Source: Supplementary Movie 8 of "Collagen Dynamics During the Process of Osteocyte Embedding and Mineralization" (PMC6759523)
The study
The authors use long-term live imaging of primary bone cells from transgenic mice to follow how type I collagen matrix is laid down and how osteocytes come to lie within it. Cells are isolated from the calvaria (skull bones) of 7 to 8 day old mice and grown in osteogenic medium, in which they form mineralizing bone nodules.

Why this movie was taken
It is a closer look at the collagen network in an untreated osteogenic culture. Left panel: GFP-tagged type I collagen (shown in grey; gamma 0.5 applied, so faint signal is boosted). Right panel: DIC view of the same field, showing the cells. Two white arrowheads in the left panel each mark a collagen fibril. Widefield microscopy, 20x objective, best-focus plane from 5 optical planes, one image every 30 min. The printed clock runs from 50 to 66 h, counted from the start of imaging on day 3 of culture. Scale bar 50 µm.

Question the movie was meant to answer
How do individual collagen fibrils, including the two marked ones, behave over these 16 hours in relation to their neighbours and the cells?

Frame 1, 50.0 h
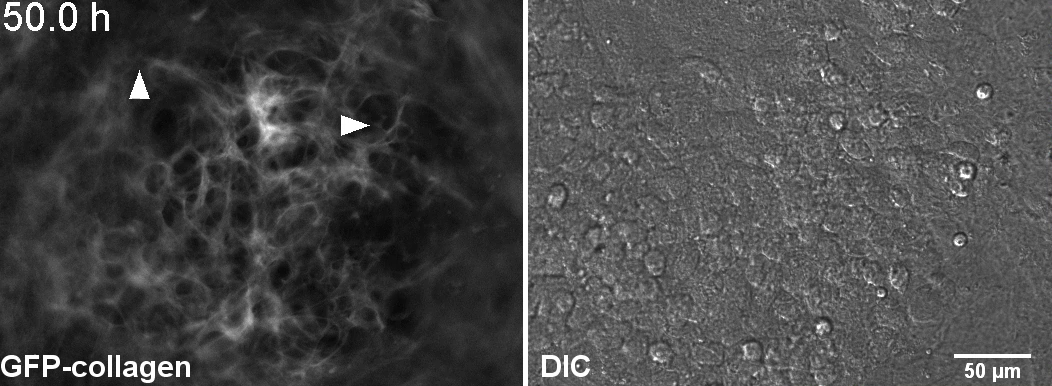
Osteoblasts from mouse skull are building bone matrix here. In general, they secrete procollagen, which is trimmed outside the cell, assembles into fibrils and is stabilised by cross-links; some cells are then surrounded by this matrix and become osteocytes. Cells also grip collagen through integrins and pull on it with actomyosin, so a fibril can be displaced or bent by cells as well as lengthened or thickened by new deposition. The movie tests how much each fibril moves on its own and how much with its neighbours and the cells.

At 50 h the culture has already assembled a connected network. GFP-collagen forms curved strands around dark, rounded gaps, many roughly 10-20 µm across. That is about cell size, so cells probably occupy many of them and have shaped the mesh, though the crowded, overlapping layer in DIC makes one-to-one matching difficult. The strands resolved at 20x are probably bundles of much thinner fibrils. Collagen is densest where strands converge in the central nodes, while the hazier margins may hold sparser or out-of-focus matrix; the gamma setting exaggerates the faint signal. Both marked fibrils lie in the upper network and appear linked to surrounding strands. One frame cannot show whether the mesh is fixed or moving, nor which cells are becoming osteocytes.

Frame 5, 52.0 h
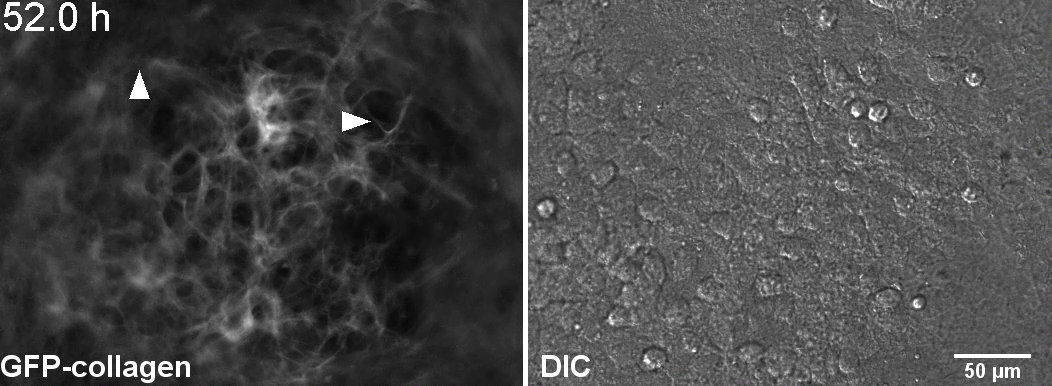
The cells rearrange much faster than the collagen framework over these two hours. In DIC, cell outlines change almost completely between half-hourly images, and two rounded cells come closer together, so they are not a newly divided pair moving apart. Meanwhile the dense collagen nodes and most of the larger gaps stay recognisable. Cross-links and shared junctions probably hold the mesh together while cells crawl over or through it.

Near the sparse edge, the marked site gains a dividing strand. From 51 h a thin strand about 25 µm long becomes visible across the gap and meets the neighbouring curved fibril at a sharp V, separating a larger outer gap from a smaller inner one. It was probably pulled taut or brought into focus, because half an hour is short for building such a length, though new assembly is not excluded. The V junction moves by less than 1 µm and stays joined to the lower strands. The other marked fibril barely moves.

The lasting gaps beneath such mobile cells weaken the idea that each gap holds one resident cell, unless DIC mainly shows cells in another plane.

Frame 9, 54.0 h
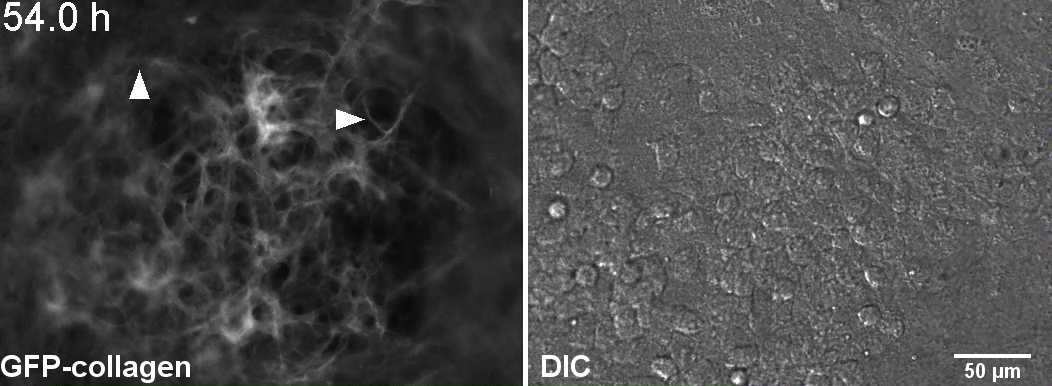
The matrix keeps deforming locally without coming apart. Near the sparse edge, the marked strand that divides the two gaps holds its position until about 53.5 h, then bows about 3 µm inward, toward the nodule centre. This widens the outer gap and narrows the inner one, while the V junction with the lower strands moves by less than 1 µm. The other marked fibril barely moves. A strand that bows between fixed ends fits a local pull from the inner side or a push from the outer gap, transmitted through a linked network, better than flow of the whole mesh. Elsewhere, individual strands adjust and some look sharper, which could be bending or refocusing rather than new collagen.

The cells remain far more mobile. The two rounded cells separate to nearly 30 µm by 53.5 h, then approach again by 54 h. The larger one becomes irregular and rounds up again without visible division. They are probably moving over the layer, with no collagen strand visibly following them, so they are weak candidates for the force on the fibril.

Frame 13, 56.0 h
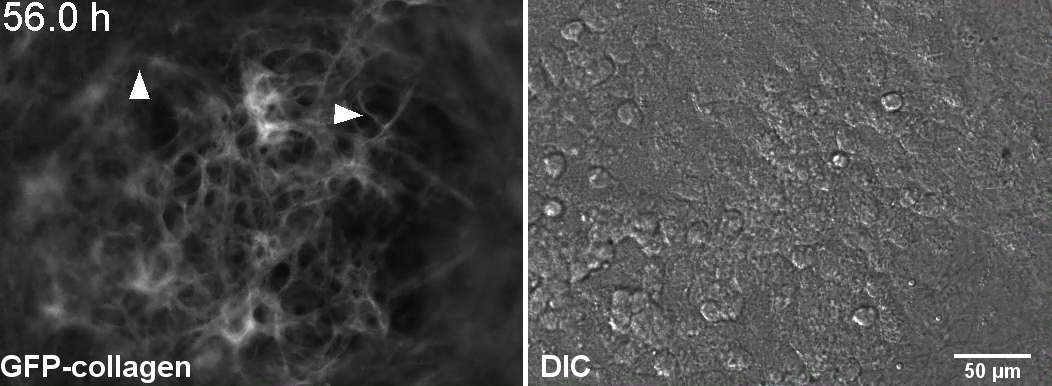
The cells partly lose contact with one another while the collagen beneath keeps its architecture. In the lower part of the nodule, on the side away from the sparse edge, a long, sharp cell margin appears by 55 h, facing a lobed cluster across a smooth space. The space persists to 56 h as the margin changes shape. Neighbouring cells have probably retracted or crawled apart, though a change in the best-focus plane could sharpen this edge. The hazy collagen there shows no matching tear, suggesting that the cells slide over the matrix or grip it too weakly or briefly to split it.

The marked strand near the sparse edge bows farther inward until 55 h, then becomes kinked by 56 h as its V junction shifts by about 4 µm, still attached to the lower strands. The load has therefore reached the junction as well as the strand; refocusing may explain its fainter look, but not the move. The other marked fibril barely moves. The two rounded cells, if still the same pair, end about 50 µm apart without visibly dragging collagen.

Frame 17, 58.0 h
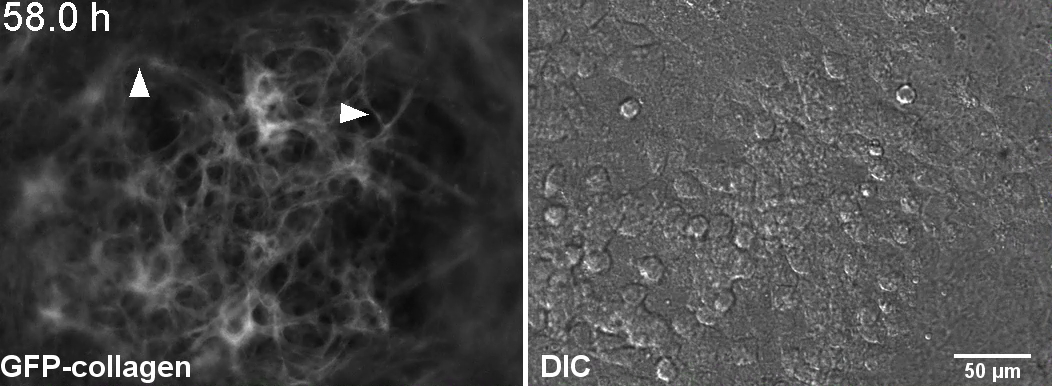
The local strain reverses while the junctions hold. Near the sparse edge, the marked strand that had bowed toward the nodule centre straightens and moves about 4 µm outward, so that the inner gap grows as the outer one narrows. Its V junction moves by less than 1 µm and stays attached. Either the inward load has relaxed or cells now push from the inner gap or pull from outside; the reversal argues against steady one-way creep. The other marked fibril barely moves. Several collagen nodes on the flank away from the sparse edge brighten by roughly a tenth while the background does not, which may reflect added or gathered collagen.

The cells change faster. In the lower nodule, more separate rounded cells stand beside the remaining lobed margins by 58 h. On the inner side of the fainter marked fibril, an isolated cell rounds up sharply in place, perhaps detaching or preparing to divide. The smaller member of the rounded pair drifts about 25 µm toward the sparse side and turns granular. By 58 h a second small round body lies about 25 µm from it, so fragmentation, division or arrival of another dying cell are all possible. No collagen strand visibly follows either.

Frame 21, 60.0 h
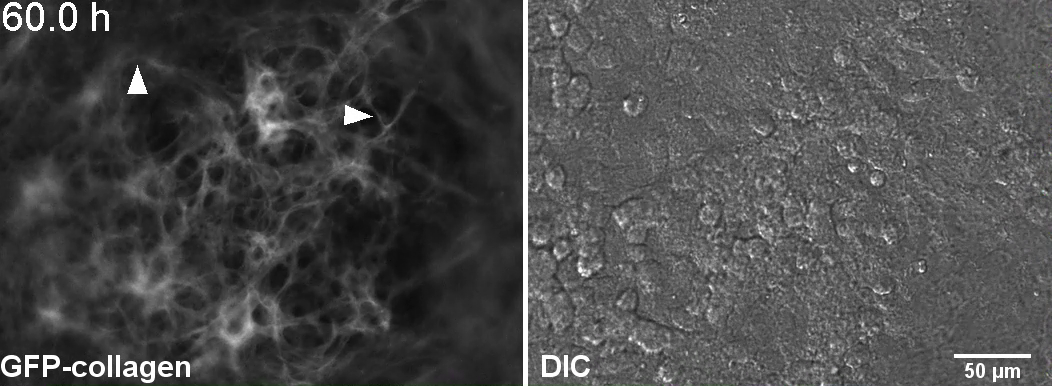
The cells regroup while the collagen beneath them keeps its framework. In the lower nodule, the separate rounded cells of 58 h give way by 59-60 h to angular clusters with long, straight margins around smooth spaces. One rounded cell holds its place until 59.5 h, then loses its crisp outline, probably flattening or leaving focus. Contacts are apparently made and broken within an hour, yet the dense collagen nodes below persist, so this reshuffling does little to the mesh.

The isolated cell on the inner side of the fainter marked fibril stays sharply round to 58.5 h, then softens in place. It shows no visible division, which makes transient rounding likelier than mitosis or complete detachment.

The marked strand near the sparse edge moves about 2 µm farther outward and now curves the opposite way from 54-55 h, bulging into the outer gap while still joined below. This supports a sustained change in the balance of forces across the strand. The other marked fibril keeps its arch within about 1 µm, so the strain remains confined to one part of the nodule margin.

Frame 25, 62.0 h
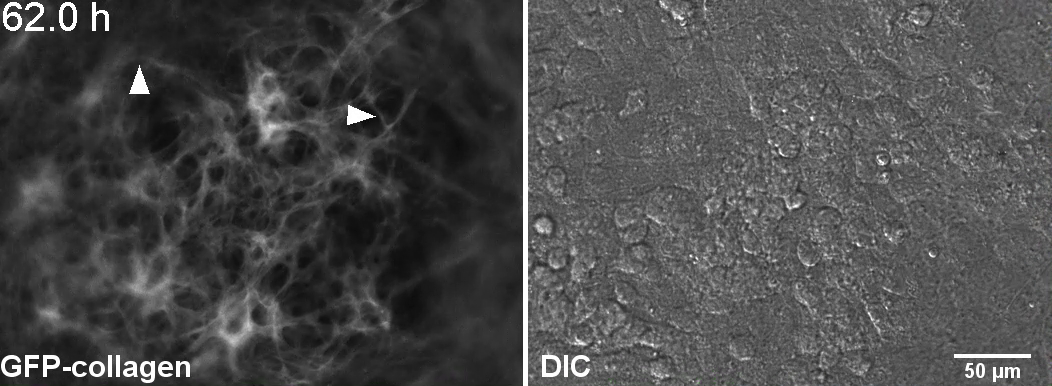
The collagen mesh keeps yielding very slowly while some cells above it now hold together. The marked strand near the sparse edge creeps about 2 µm farther outward, still attached below, so the load on it has persisted or recurred. The other marked fibril still holds its arch within about 1 µm. The main nodes persist, but the central gaps are being remodelled: by 62 h that region is crossed by finer strands, so the mesh is less permanent there than at its nodes.

In the lower nodule, a small stack of cells stays in contact for the full two hours, so not all contacts turn over within an hour. At the nodule's flank, a cell rounds up sharply by 61 h and remains round and undivided at 62 h; mitotic entry and loosened adhesion both remain possible. The isolated cell inside the fainter marked fibril is oval at 60.5 h, round at 61-61.5 h and angular at 62 h, probably respreading or contracting in turn. None visibly drags collagen, so the cells loading the mesh remain unidentified, perhaps lying in another plane.

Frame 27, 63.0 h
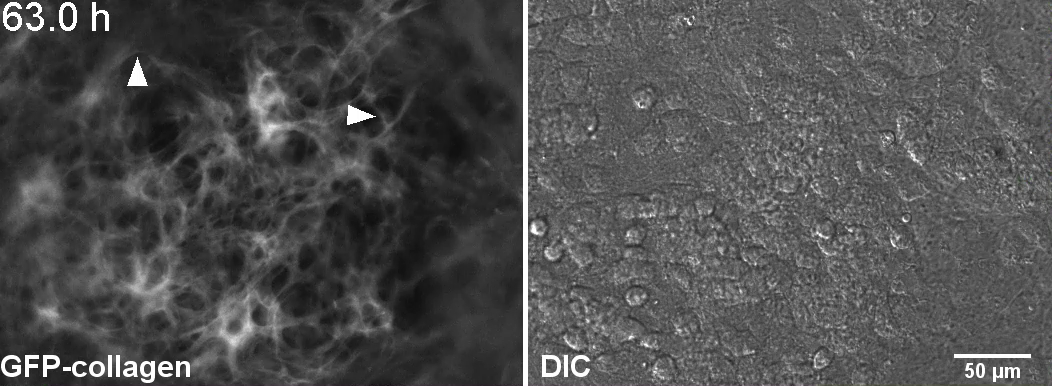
The strain in the collagen mesh shifts to a different place this hour. The marked fibril farther from the sparse edge, still until now, bows 4-5 µm away from the nodule centre in two similar steps. Its arch steepens while its joined flanks move less, so the strand is being stretched or drawn along from its ends. The marked strand near the sparse edge barely moves. Unequal motion argues against whole-field drift and suggests that local loads rise and fall separately, with the network absorbing each displacement. The dense nodes hold. GFP signal rises by about a fifth across nodule and background alike at 62.5 h; such a uniform jump points to imaging conditions, so the clearer fine strands need not be new collagen.

The isolated cell on the inner side of this arch, angular at 62 h, appears to round up again by 62.5 h and stays undivided. If it is the same cell, this favours reversible changes in adhesion or contractility over shrinkage. It does not touch the moving arch in DIC. The lower-nodule cells regroup into rows without visibly dragging collagen, so the source of the load remains unknown.

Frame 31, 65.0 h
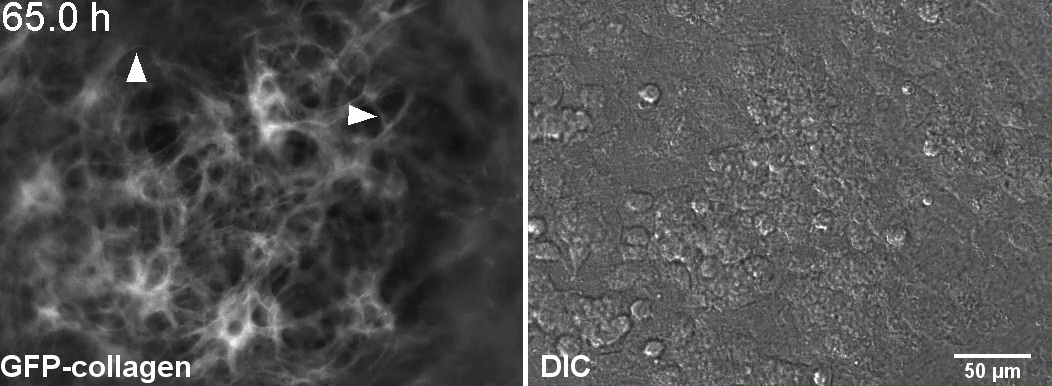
The collagen network yields in one place and holds elsewhere over these two hours. The fainter marked fibril bows about 3 µm farther from the nodule centre, mostly before 64 h, and then stays there without springing back, which fits persistent load or lasting deformation. The marked strand near the sparse edge shifts by less than 1 µm and stays joined below. It looks more like part of a closed loop at 65 h, but other rings in the upper network sharpen in the same half hour, so refocusing is likelier than new collagen. Nodes in the lower nodule and on the flank away from the sparse edge brighten by roughly a fifth to a third, more than the background or the upper node, so cells may be adding collagen there or gathering existing fibrils.

In the lower nodule, cells gather into lobed, sharply bounded clusters beside smooth spaces, without visibly tearing the collagen. The isolated cell inside the fainter marked fibril stays round and undivided throughout, favouring weakened adhesion or sustained contraction over a normal, brief mitosis.

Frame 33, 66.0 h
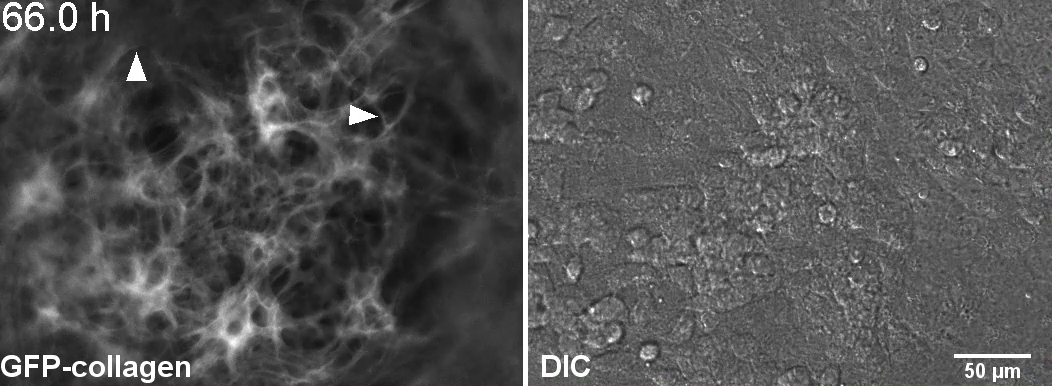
The collagen mesh ends nearly still, with the earlier deformation retained. Both marked fibrils move less than 1 µm in this hour, and neither springs back from its earlier displacement. The dense nodes and the loop beside the sparse edge keep their connections. Balanced tension or lasting rearrangement of the linked fibrils could each hold these positions.

The cells above the mesh stay restless. In the upper nodule, a granular layer resolves into separate rounded cells by 65.5 h, then into a radiating cluster beside a compact row by 66 h, probably through changing contacts and contraction, though refocusing may sharpen their margins. A small granular round body moves about 10 µm one way and then farther back, so it is probably loosely attached.

Across the 16 hours, the mesh also spreads: tracked patches move away from the nodule centre, enlarging the network by about 3% in each direction and shifting its flanks 5-10 µm. The marked fibrils bend and shift at their own times on top of this spread, which fits traction or pushing by cells within a linked network better than independently migrating fibrils. The movie does not identify which cells supply the force or show one becoming an osteocyte.

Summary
Osteoblasts secrete type I collagen, which assembles outside them into fibrils, while cells can pull or push the matrix they contact. In this untreated nodule, a connected GFP-collagen mesh with roughly cell-sized gaps is already present at 50 h. Its main dense nodes stay recognisable to 66 h, whereas cell outlines above it change every half hour. Three slower changes run together in the mesh. It spreads outward by about 3% in each direction; its strands bend locally; and the central gaps are progressively replaced by a finer mesh. The marked strand near the sparse edge, visible from 51 h as a wall between two gaps, bows inward until about 55 h, then reverses and moves 8-10 µm outward by 62 h, where it stops, still joined to its neighbours. The other marked fibril keeps its arch until 62 h, then bows about 7 µm away from the nodule centre, mostly by 64 h.

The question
Largely answered for motion, not for cause. The marked fibrils bend and move several micrometres at different times and in their own directions, one even reversing, while junctions and dense nodes hold (compare 52, 55, 58, 62 and 64 h). Neither whole-field drift nor the slow common spread explains this; each fibril deforms as part of a connected network. The authors' caption attributes it to motion of underlying cells, and traction or pushing by cells is the likeliest cause, but no cell is seen moving a fibril, because DIC does not resolve those contacts. Degradation and osteocyte embedding are not established.

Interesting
First, the whole network spreads while its strands bend. Cell crowding, new matrix or outward traction could each drive this. Confidence is high for the spread in the image plane and low for its cause; strain maps with and without blebbistatin or a block of collagen secretion would separate them.

Second, several nodes in the lower nodule and on the flank away from the sparse edge brighten 1.5- to 2.2-fold between 50 and 62 h, before a field-wide signal jump at 62.5 h, while the background stays flat and the upper node dims by about a fifth. In the authors' longer movie of this nodule the bright lower node persists at day 7. Cells may be adding collagen there or gathering existing fibrils. Confidence is moderate to high for a real local gain, low for its cause, since focus contributes; photobleaching or photoconverting a node in calibrated confocal stacks would separate new from old collagen.

Third, the marked strand near the sparse edge changes its curvature as the inner gap grows and the outer one narrows, as if the pressure or pull of two neighbouring cells had changed places. Confidence is high for the reversal and low for the cells; membrane and actin labels in the same plane as the collagen, with faster imaging, would show whether cells fill these gaps.

